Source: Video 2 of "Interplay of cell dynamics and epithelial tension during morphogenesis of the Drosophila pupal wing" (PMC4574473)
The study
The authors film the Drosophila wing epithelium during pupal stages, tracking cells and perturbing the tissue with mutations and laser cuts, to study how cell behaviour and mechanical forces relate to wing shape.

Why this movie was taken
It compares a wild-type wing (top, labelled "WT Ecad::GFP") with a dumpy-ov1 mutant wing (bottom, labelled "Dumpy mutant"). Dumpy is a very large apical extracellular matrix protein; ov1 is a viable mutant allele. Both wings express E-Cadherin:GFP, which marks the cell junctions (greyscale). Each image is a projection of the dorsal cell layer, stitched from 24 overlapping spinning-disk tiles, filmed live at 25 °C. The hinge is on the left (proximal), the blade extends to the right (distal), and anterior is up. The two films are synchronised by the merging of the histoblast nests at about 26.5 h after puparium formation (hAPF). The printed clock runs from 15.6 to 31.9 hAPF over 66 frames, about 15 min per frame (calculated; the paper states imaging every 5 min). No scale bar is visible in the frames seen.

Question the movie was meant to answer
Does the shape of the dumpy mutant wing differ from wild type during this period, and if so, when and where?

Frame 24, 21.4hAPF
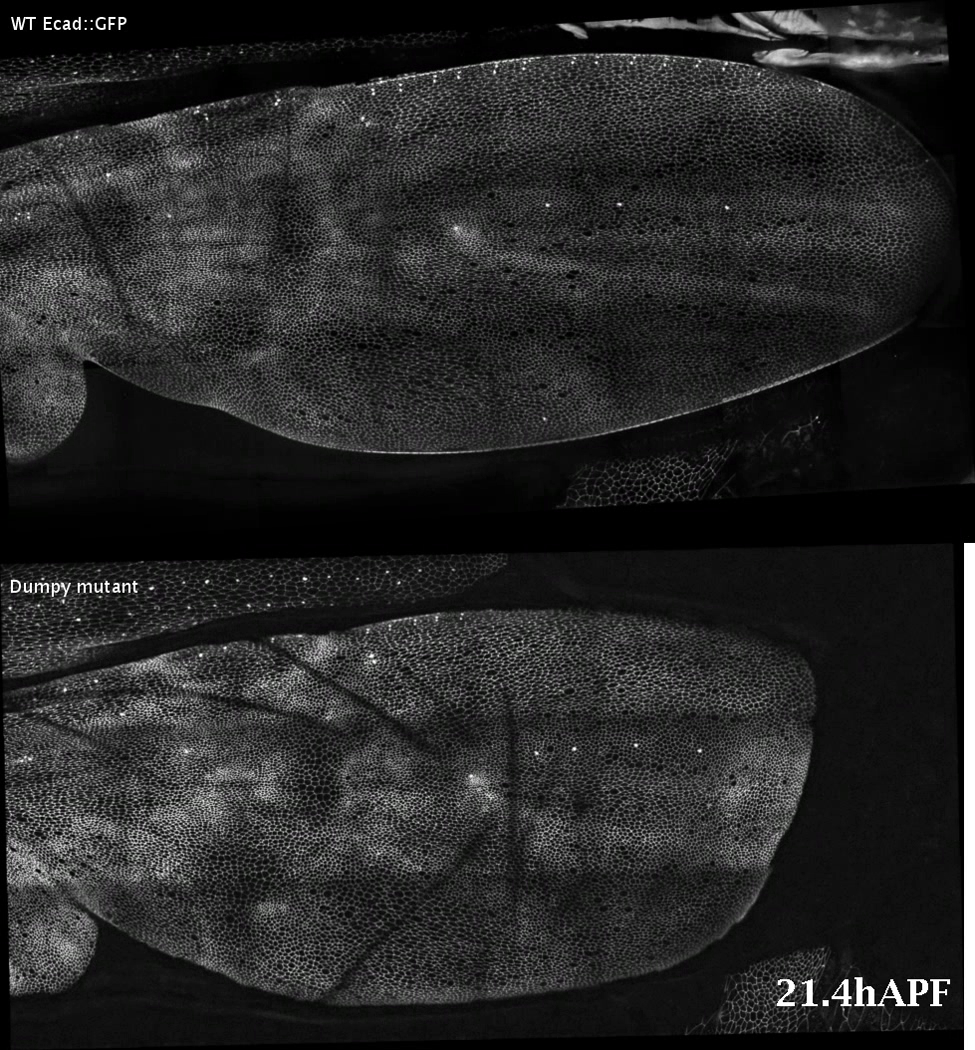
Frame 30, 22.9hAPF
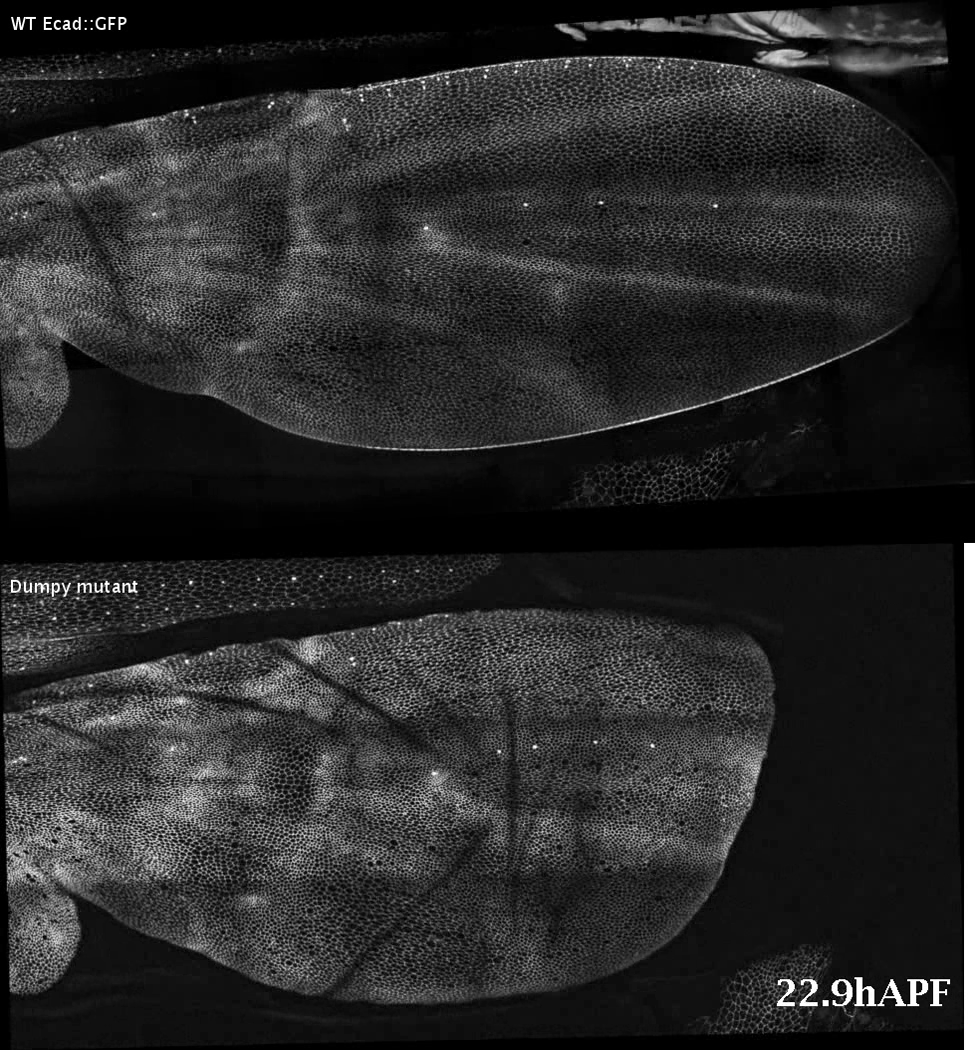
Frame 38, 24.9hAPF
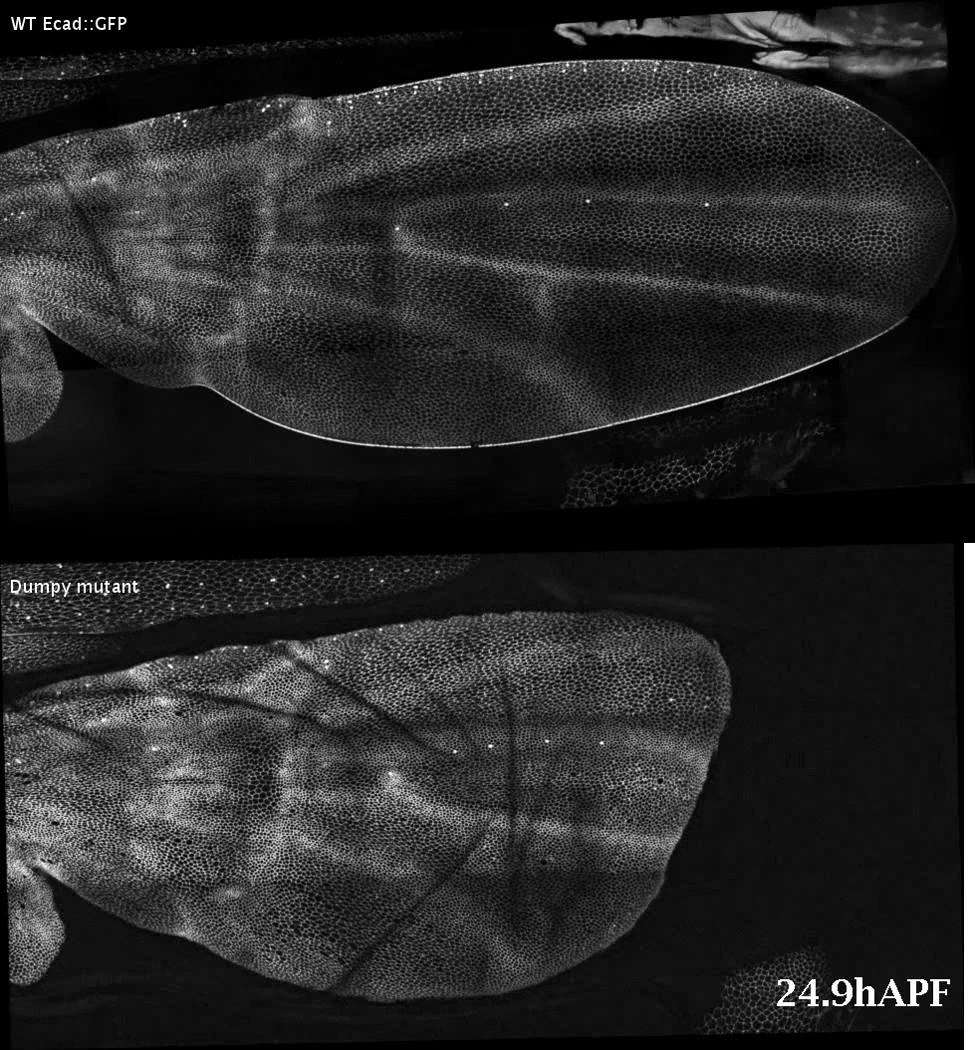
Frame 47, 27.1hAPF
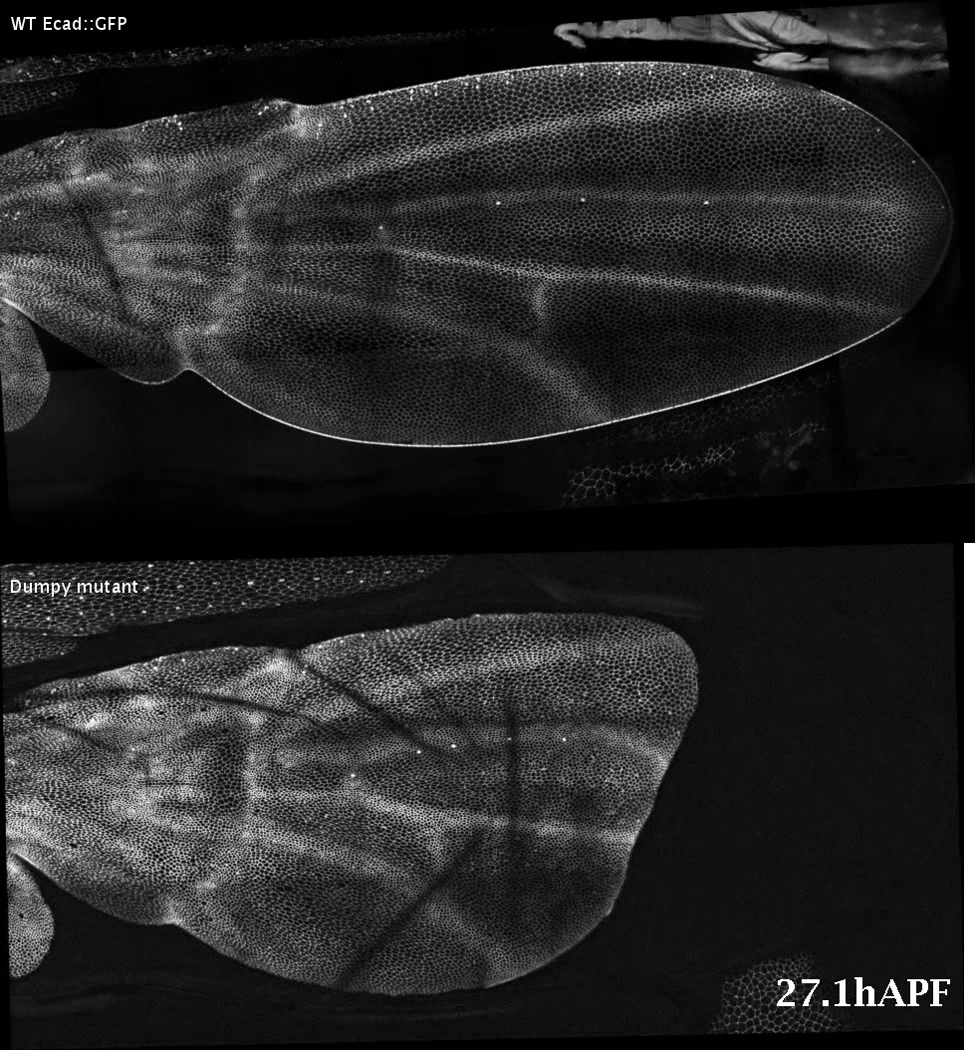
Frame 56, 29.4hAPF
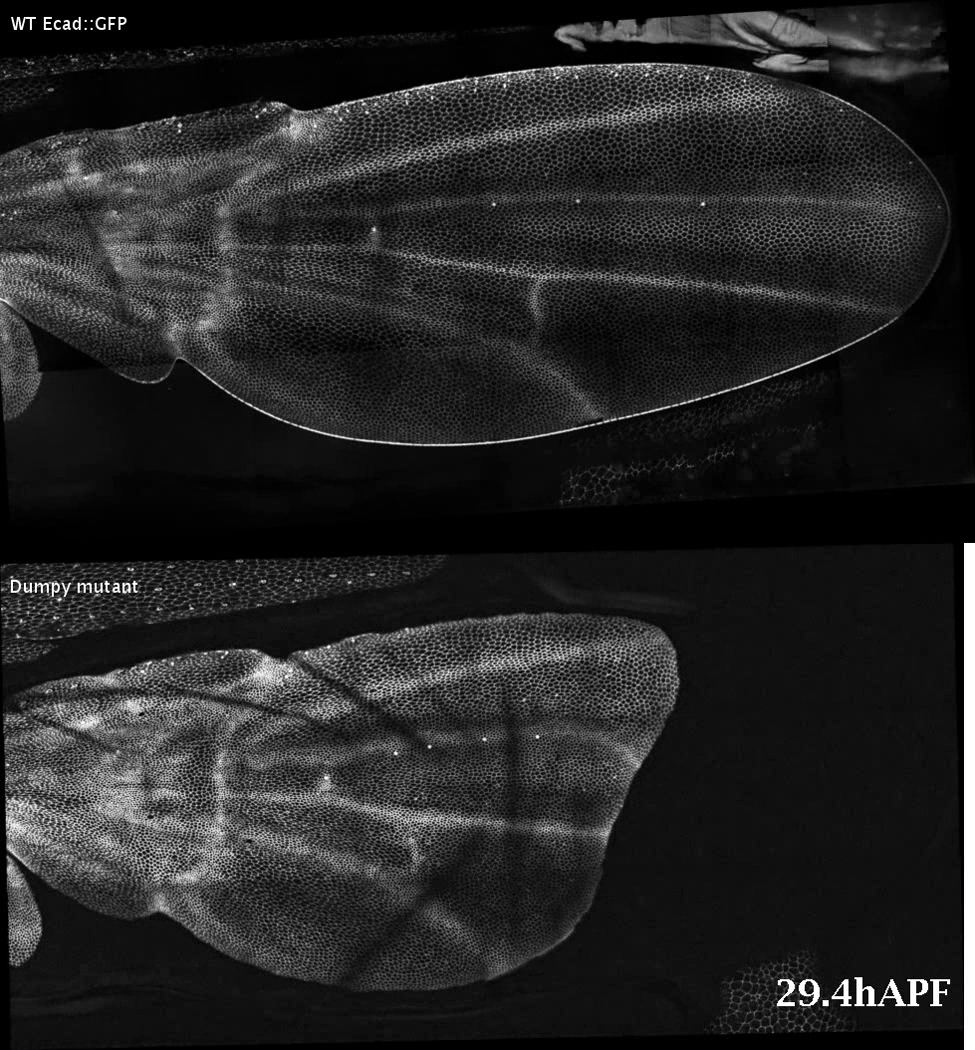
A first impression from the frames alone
A sharply bounded island of large cells sits inside the contracting hinge. From about 20 h a lens of conspicuously large, dim-centred cells is surrounded by small hinge cells, with an abrupt distal edge at the future border line. It narrows along the proximal-distal axis by about 29 h. A comparable dark patch is visible in wild type around 20 h. Hinge contraction is thus not uniform: these cells contract late, or are held open by the pull of neighbours on both sides. The notes treat the hinge as one contracting unit.

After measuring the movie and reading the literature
Large-celled hinge patch contracts late
In all four fly wings examined, a patch of hinge tissue beside the wing blade has larger cells than its neighbours, and in the two wings tracked over time it kept most of its area until about 21 hours while the neighbouring tissue shrank, and then shrank itself.

The source paper treats the contracting wing hinge as one block. The first reader noticed an island of large cells just proximal to the hinge-blade border. What could not be tested comes first: there is no Myosin, cell height or gene marker, no cut inside the patch, and only two wings were tracked from the start. Cause is therefore open.

The island is real. Its cells are larger than their neighbours in 4 of 4 wings, three wild type and one dumpy mutant. At 21.4 h in the mutant they measure about 31 px2 against about 13. That ratio ranges from 1.2 to 2.8 with segmentation settings, because neighbouring cells are near the resolution limit; a segmentation-free estimate gives 1.5-1.7, and flattening brightness does not remove it. So it is neither a signal effect nor a mutant feature. In wild type at 15 h it is not yet distinct from tissue distal to it.

The timing was measured in two wings. Up to about 20.5 h the patch lost 9% of its area in both, while the proximal flank lost 36% (mutant) and 47% (wild type). Afterwards the patch lost 34% and 28%, the proximal flank 16% and 14%. The patch is thus late relative to the proximal hinge in 2 of 2. Relative to the distal flank it is late in the mutant only: in wild type that flank lost 38% and then 35%. The early mutant tracking is the weakest part.

Tissue area was held early, but cell area was not: median cell area in the wild-type patch nearly halved by 20.5 h as cell number rose. After about 17.4 h number there is steady, so later shrinkage is mainly per cell. In the mutant, counts rose late, so that split is less clean. In Video 9 the patch remained large-celled near the end.

Late contraction is therefore supported narrowly. Being held open by neighbours is not shown, and one distally cut wing kept a patch with similar cell size, though pull within the hinge remains possible. The paper's Dumpy map appears to cover this strip, so pinning to the cuticle is a live rival.

I found no description of the patch in the passages and figures opened; Fig 2-figure supplements 2 and 3 were not opened. TissueMiner (PMC4946903) maps cell area in such wings and may display the patch unnamed. Ray 2015 was not read. What is left as new is a modest description: a large-celled distal-hinge patch whose contraction lags the proximal hinge.

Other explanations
Shares of cause; together with the 50% above they sum to 100%.

1. Pinned by Dumpy links to the cuticle (20%). For: by eye, the paper's Dumpy::YFP overlay at 22 h covers this strip. Against: it also covers small-celled tissue, and the patch persists in dumpy-ov1. The overlay joins two wings and I did not register it; whether ov1 removes hinge links is unknown to me.

2. Held open by pull from the neighbours (10%). For: the flanks shrink while the lens does not, and the lens is longest along PD early on in WT. Against: in 1 of 1 distally cut wing the patch bins still peak at about 40 px2 at 20.0 and 21.9 h, as in WT; pixel scales were not calibrated between movies. In the mutant the patch is large-celled at 15.6 h. Pull arising inside the hinge was not tested.

3. Different division timing (10%). Counts in WT rise 1.6-fold in both lens (45 to 74 by frame 30) and proximal flank (129 to 206 by frame 20), which argues against division alone; these are segmentation counts, not tracked divisions.

4. Tilt or height change in projection (10%). Not tested.

Signal level as the cause of the cell-size contrast was tested and rejected. Pure under-segmentation is unlikely: outlines match resolved cells in the patch.

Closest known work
Nearest opened: PMC4946903 (TissueMiner 2016; keyword passages). Same: colour-coded cell area maps of the pupal wing at 22 and 31 hAPF, noting small cells in proximal hinge and veins. The patch may be displayed in its Fig 2A or Video 4, which I could not view. Left as new: naming the distal-hinge patch, its repeat in 4 wings, and its late area loss in 2.

Also opened by keyword: PMC10843330 (hinge as one region), PMC7617321 (hinge contraction as source of tension, distal blade imaged), PMC11806038 (hinge tension timing, blade cell area), PMC6035286 (matrix removal at 4-7 hAPF). None of the passages returned describes a hinge subdomain.

Not read: Ray 2015 (not returned by search) and Aigouy 2010, both directly relevant.

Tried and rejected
Signal level: brightness flattening changes nothing. Shifting cell population in the mutant: tracked points stay on the patch. Mutant-only effect: 3 WT wings show the patch. Cuticle shadow: lines lie near the patch in WT movies, but it is clear of lines in the mutant. Video 7 was unusable. A second, posterior large-cell patch was seen and not measured. My first version said the cells keep their size until 21 h, and that the patch is distinct at 15 h in all wings; the WT numbers contradict both and I have withdrawn them.

